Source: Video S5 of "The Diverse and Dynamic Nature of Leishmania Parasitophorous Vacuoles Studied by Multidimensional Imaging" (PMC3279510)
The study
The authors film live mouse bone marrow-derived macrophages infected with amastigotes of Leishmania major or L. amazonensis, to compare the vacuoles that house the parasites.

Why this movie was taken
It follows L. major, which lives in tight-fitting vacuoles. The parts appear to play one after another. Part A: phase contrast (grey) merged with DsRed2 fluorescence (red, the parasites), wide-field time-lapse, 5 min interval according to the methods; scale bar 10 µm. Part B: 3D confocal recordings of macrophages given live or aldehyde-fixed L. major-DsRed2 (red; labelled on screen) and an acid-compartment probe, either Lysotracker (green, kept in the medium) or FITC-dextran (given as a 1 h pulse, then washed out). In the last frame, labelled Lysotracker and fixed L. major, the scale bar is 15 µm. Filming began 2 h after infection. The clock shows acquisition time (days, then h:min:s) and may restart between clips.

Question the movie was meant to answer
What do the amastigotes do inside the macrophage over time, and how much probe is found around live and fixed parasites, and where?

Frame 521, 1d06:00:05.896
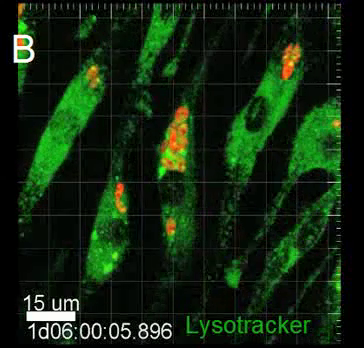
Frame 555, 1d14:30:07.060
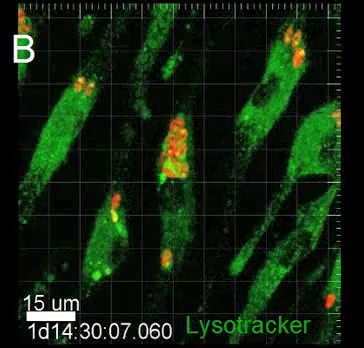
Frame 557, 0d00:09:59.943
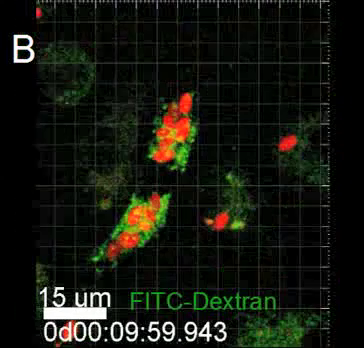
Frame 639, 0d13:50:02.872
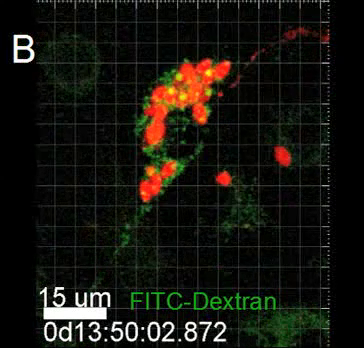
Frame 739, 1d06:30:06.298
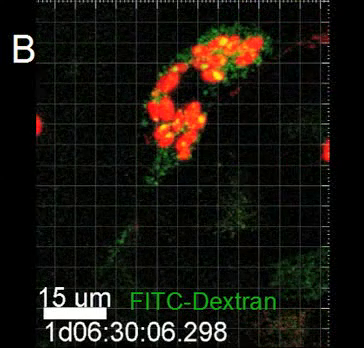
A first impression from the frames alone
A lightly infected macrophage apparently destroys its lone amastigote in stages, and may have killed one before, while a heavily loaded neighbour keeps its parasites. Seen: at 0 h 10 the lone parasite is flanked by a small DsRed2 fragment and by dextran vesicles with mixed signal. The parasite rounds up from about 13 h 30, shrinks, fragments from about 17 h 10 and is gone by 20 h 10. Mixed DsRed2/dextran granules then fill its host and fade. The crowded host's parasites keep their shape and DsRed2 throughout, and another lone parasite also survives. Known: activated macrophages can kill Leishmania, but filmed single-parasite death is uncommon, and the background predicts survival. Inference: the early fragment suggests this cell had already destroyed another parasite, so killing competence may be a property of individual macrophages. Rounding about 3-4 h before fragmentation could be an early sign of death. This is one event, and the parasite may have been unfit on arrival.

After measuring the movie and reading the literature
A lone parasite rounds, breaks up, and vanishes
Over about seven hours one Leishmania parasite, alone in its macrophage, rounded up, shrank and broke into red specks that spread through that cell and faded, while another lone parasite in the same field stayed whole; whether the macrophage killed it is not shown.

What cannot be tested comes first: the movie carries no reporter of parasite viability or macrophage killing, so it shows a breakdown, not its cause.

Leishmania major is expected to settle in its macrophage and divide. In the FITC-dextran clip two lone parasites can be followed, and one of them is lost. It keeps an ordinary oval shape for about 13 hours. Between 12.8 and 13.8 h its aspect ratio falls from about 1.7 to 1.1, and by 16.2 h its projected area is about half, with brightness nearly unchanged. Pieces separate at 17.2 h and no compact body is left by 20.2 h.

The best evidence for breakdown rather than escape from view is that the red signal moves. Parasite red falls from 30k to 5k while red in its host's dextran area rises from 9k to 23k, and the total changes only from 46k to 42k. Four other regions show no red rise at that time. The other lone parasite keeps its shape and enlarges by about a quarter.

Green within the parasite also rises during rounding, from 0.045 to about 0.2 of its red in core pixels, before fragmentation; the other parasite stays at or below 0.045 on average. The lysosome tracer may therefore gain access early in death. This is one parasite in a compressed projection, and some earlier values reached 0.13 when dextran vesicles lay close by, so it is a lead.

The wider interpretation is weak. Mixed granules are really present in this host at the first frame, but a neighbour without a visible parasite has them too. The parasites came from mouse lesions at five per macrophage, so swallowed debris explains this at least as well as an earlier kill. A surviving lone parasite argues against light load as the cause. On checking, a cell at the lower right edge also fills with red granules from about 24-25 h, without a visible source: perhaps a second breakdown out of view, which would not fit a single special macrophage.

No fragmentation was seen in sampled frames of three other L. major movies or the two other live clips, all chosen to show division. Figures 4-6 and the passages read in the paper do not report the event. Digestion of L. major amastigotes by BALB/c bone marrow macrophages is known from electron microscopy and autophagy knockdown (PMC4521392). What is left as new is the filmed order and timing in one parasite.

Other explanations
1. Parasite left focus or cell, about 3%. Against: red appears in the host as it leaves the parasite; fragments resolved.
2. Bleaching, gain or display change, about 2%. Against: four other regions and the second lone parasite do not change.
3. Host death or transfer to another phagocyte, about 5%. For: from about 6 h the parasite lies at the edge of the dextran area and no membrane marker shows the cell border. Against: debris fills the same footprint, which remains to 30 h.
4. Early mixed granules are an earlier kill by this same macrophage (first reader), about 30%; debris or dead parasites taken up with the lesion-derived inoculum, about 55%; other shed material, the rest. A parasite-free neighbour has the same signal, which could equally mean that it too had digested a parasite.
5. Killing competence belongs to individual macrophages, about 15%. One death in one host cannot test clustering. Against a simple form: a second cell gains debris late.
6. Light load as the cause, about 10%. Against: the other lone parasite, also in a weakly dextran-loaded host, survives (1 of 2), and single parasites persist in the Lysotracker clip.

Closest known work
NEAREST: PMC4521392 (opened by keyword): BALB/c bone marrow macrophages given L. major promastigotes; electron microscopy at 24 h shows digested amastigotes with defective membranes, and ATG5 knockdown raises infection at 48 h. Same host cell type, species and outcome, without added activation in the passages read. Differs: fixed snapshots and population counts, promastigote-started. What is left as new is only the filmed order and timing in one parasite: rounding, green gain, fragmentation, dispersal.
PMC2998430 (same group, opened by keyword): live imaging with L. major-DsRed2; log-phase promastigotes destroyed in their own vacuoles. Differs in stage.
PMC6211768 and PMC10443809 (opened by keyword): live tracking of L. major in macrophages, but about proliferation, host death and transfer; passages read describe no digestion of single parasites.
PMC3279510: the source.
Other hits seen as abstracts only; none describes filmed staged death of one amastigote in an untreated macrophage.

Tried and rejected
Rejected: FITC crosstalk as the source of mixed granules; focus loss or exit; a field-wide rise of red; an edge effect for the green rise (core-pixel test).

Measurements against or limiting the reading: (a) the lone parasite already had green/red of 0.08-0.15 at several early times, core up to 0.096 before 4.5 h and 0.13 at 4.5-9 h, when ring green was often high (20-35) from overlying vesicles; the later plateau of 0.18-0.23 is above all of these, but the 13-15 h values are not. (b) The parasite-free neighbour has the same early debris. (c) The round cell's red/green also rises, to 0.3-0.39 at 26-28 h, when its signal is very weak, so late ratios are unreliable. (d) The lone host's red/green was already 0.2-0.5 before the event. (e) The lower right cell gains red late with no visible source; cell replacement or debris uptake is possible. (f) Area 178 px and aspect 1.5 at frame 657 breaks the smooth shrinkage; read as onset of break-up.

Frame 617 zero in a check is a segmentation failure. A parasite at lower left (frames 563-569), gone by 571, lies on the crowded host's tail and probably entered it; not counted as a death. Parasites in the crowded host cannot be counted, so a loss there is not excluded.

